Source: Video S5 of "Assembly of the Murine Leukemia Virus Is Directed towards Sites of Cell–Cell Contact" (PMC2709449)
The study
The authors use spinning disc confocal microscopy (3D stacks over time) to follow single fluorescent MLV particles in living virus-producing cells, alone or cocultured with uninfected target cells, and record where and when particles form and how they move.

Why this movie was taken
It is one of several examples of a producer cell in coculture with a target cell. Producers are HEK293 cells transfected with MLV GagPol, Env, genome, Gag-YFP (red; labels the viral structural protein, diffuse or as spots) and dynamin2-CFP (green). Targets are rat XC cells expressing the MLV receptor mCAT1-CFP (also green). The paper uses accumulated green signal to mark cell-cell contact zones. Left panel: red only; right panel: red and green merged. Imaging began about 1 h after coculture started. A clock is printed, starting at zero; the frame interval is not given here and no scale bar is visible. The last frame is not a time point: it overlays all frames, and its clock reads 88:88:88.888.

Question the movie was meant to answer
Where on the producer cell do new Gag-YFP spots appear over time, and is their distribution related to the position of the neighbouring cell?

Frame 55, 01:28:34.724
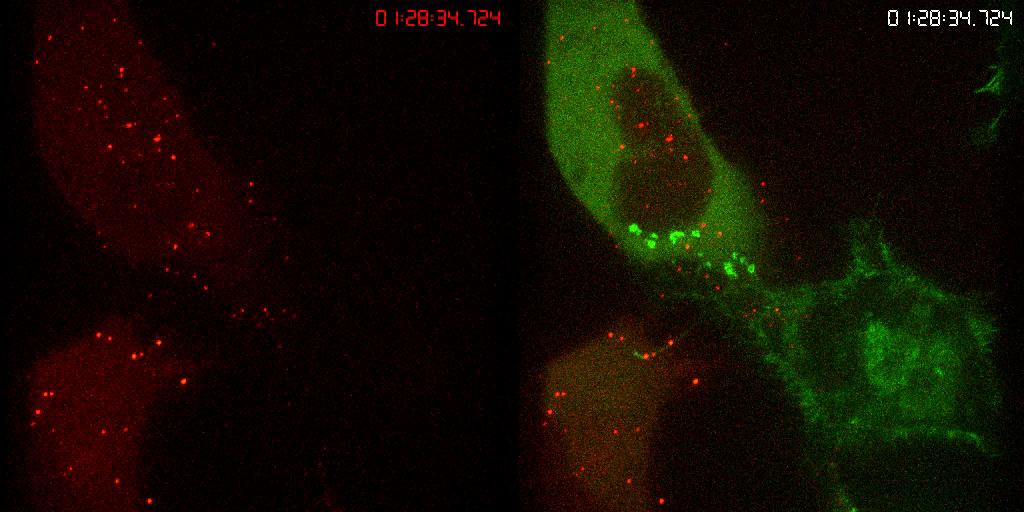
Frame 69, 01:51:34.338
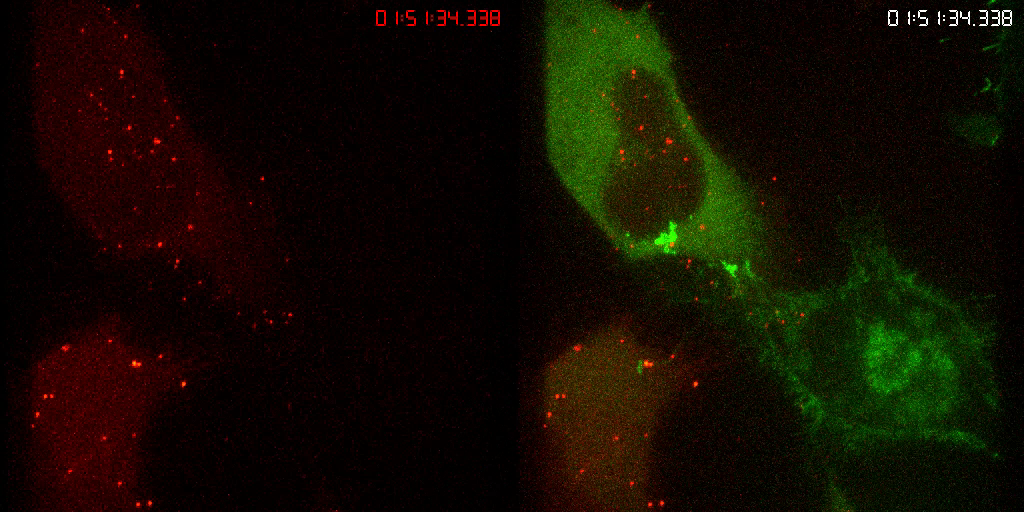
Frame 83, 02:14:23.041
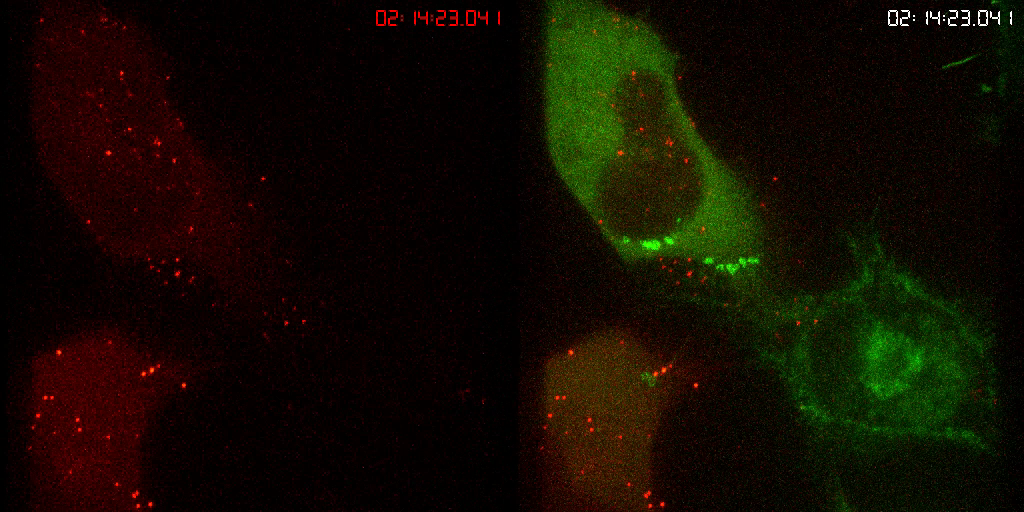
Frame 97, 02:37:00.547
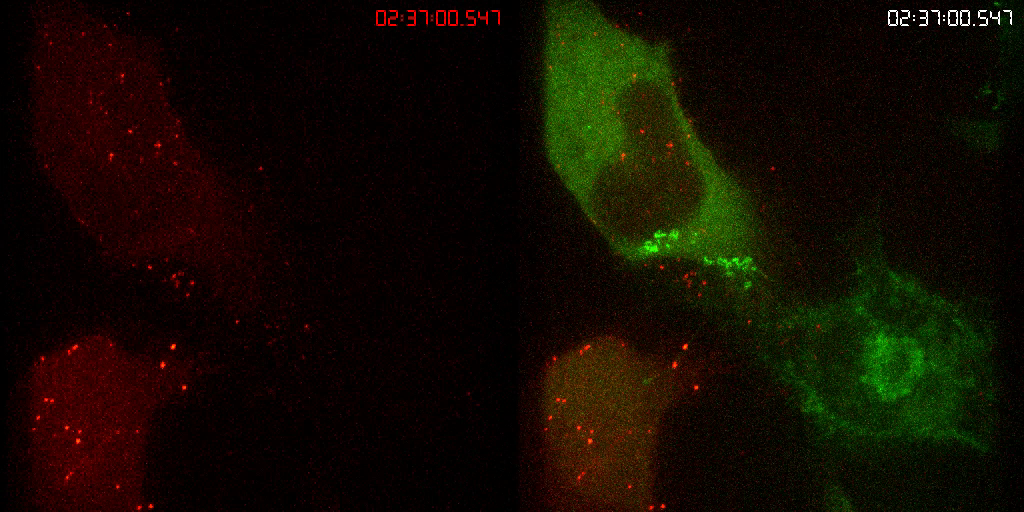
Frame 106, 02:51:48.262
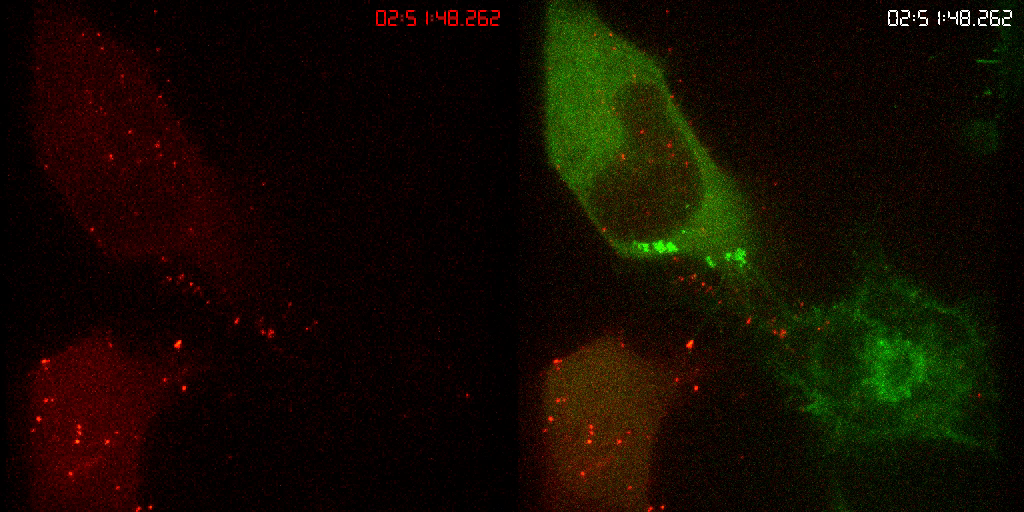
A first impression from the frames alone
Both contacts share one layout: CFP cap inside the producer outline, Gag offset toward the target. Seen: on the lower producer the protrusion ends in a bright, sometimes looped CFP tip, and Gag spots line up mostly along the shaft on the target side of it. At the upper contact, most Gag spots likewise lie between the bright CFP bodies and the target. The lower producer is much dimmer in CFP and its tip joins a target protrusion, so this tip is more likely mCAT1 than dynamin2. Inference: the bodies in the upper producer may be many such protrusion tips pressed into or pinched off by the producer, with virus gathering at the neck or shaft. This could be a repeated structural unit of the contact.

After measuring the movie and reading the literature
Virus lines a target-cell thread anchored in producer
At one of the two contacts in this movie, a thread from the uninfected cell ends in a bright knob overlapping a virus-making cell and virus spots line the thread; the other contact is only loosely similar, and the paper already describes such anchored target membranes and virus leaving from them toward the target.

What could not be tested comes first. Video S5 gives mCAT1 and dynamin2 one colour and merges its z-slices, so which protein a body holds, whether a knob is pressed into the producer, and whether it is pinched off all remain inference.

The strict layout is present at 1 of 2 contacts. At the lower one, a thin green thread from the target ends in a bright, sometimes looped knob inside the projected producer outline, with Gag spots along the thread. In frames 49-92, 78% of 158 nearby detections, and 86 of 88 along the shaft, are target-side; random points in the same cell give 40%. The same few particles recur, and before frame 49 the bias is absent, so this describes one structure for part of the movie.

The upper contact is looser. Green bodies lie about 2.3 µm inside the outline. Late, about 73% of neighbouring Gag per frame is outward of them, against 37% at equal depth elsewhere; early, there is no difference, and most of the change is a fall in the control. Along a line to the target body the bias vanishes overall (53%) and reverses for the right group (31%). The shared layout is therefore 'green inside, Gag outside', much of which geometry alone can give.

Other movies partly agree. By eye the layout is in 4 of 5. Measured, it beats a mirror control in 2 of 3 and fails in S6; a quarter to a half of bodies carry a Gag spot within 4 px, which speaks against a fixed offset. On composition, one movie without dynamin-CFP (S7) still has knobs on target threads, and one without mCAT1-CFP (S6) still has bodies in the producer. Both proteins can probably contribute, but no body in S5 can be assigned.

The source paper already holds the core: dynamin-containing endocytic areas where target membranes are anchored, receptor, dynamin and Gag at contacts, filopodia with green knobs in producers, assembly starting where CFP is high and virus then moving to the target. Fig 7C is this movie and shows the arrangement. Fragments of target cells entering Env-expressing cells are also in print.

My verdict: real at one contact, partial at the other, and explained in the source. All that is left as new is a numerical offset from one structure; assembly at the neck and uptake of knobs are untested.

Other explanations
1. Upper bodies mainly overexpressed dynamin2 on producer pits or endosomes. For: that cell is bright in dynamin-CFP; S6 has bodies without mCAT1-CFP; left group has no visible shaft. Against: S7 has such bodies without dynamin-CFP; threads reach the right group. About 45% for the left group. 
2. Geometry: surface Gag is outside any internal body. For: no contact effect in frames 1-48; S6 mirror control higher. Against: late contact 73% vs 37% (though mostly through a fall in the control) and the row on the lower shaft. Likely a large part of the upper result, about 50%. 
3. Virus already released and moving on the target shaft, not assembling at a neck. For: outward movement after frame 92 and the paper's tracks. Compatible with the best explanation; assembly at the neck was not tested. 
4. Projection overlap without invagination. Not excluded.

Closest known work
PMC2709449 (source, opened): same layout and same anchoring explanation, with receptor, endogenous dynamin and Gag separately coloured in Fig S2; no signed offset measured. PMC4717186 (opened in part): fragments of target cells internalised into MLV or HIV Env-expressing cells, endocytosis-like dents by EM (HIV Env); same pinching idea, no Gag or virus layout, cell-fusion assay. PMC2386264 (not opened, listing only): HTLV-1 at the virological synapse by electron tomography. The source's reference 14, cited for the anchoring, was not read; a guessed PMC id was not in the open collection. Left as new: only a numerical offset at one contact.

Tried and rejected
Single producer-to-target axis at the upper contact: no net bias (53%), right group 31%; the local outline normal was chosen after this result. Frames 1-48: no contact effect. Mirror control in S6: against. S7 mask rough, so its 56% vs 36% is weak. Fixed-line shaft profile unusable: the shaft swings and red spots appear in green. Time plot of CFP bodies suggests exchange between right and left groups about frames 25-40, not tracked. Not run: edge-matched control for the lower tip, body-free control positions within the upper contact, measurement of S10 and S2.

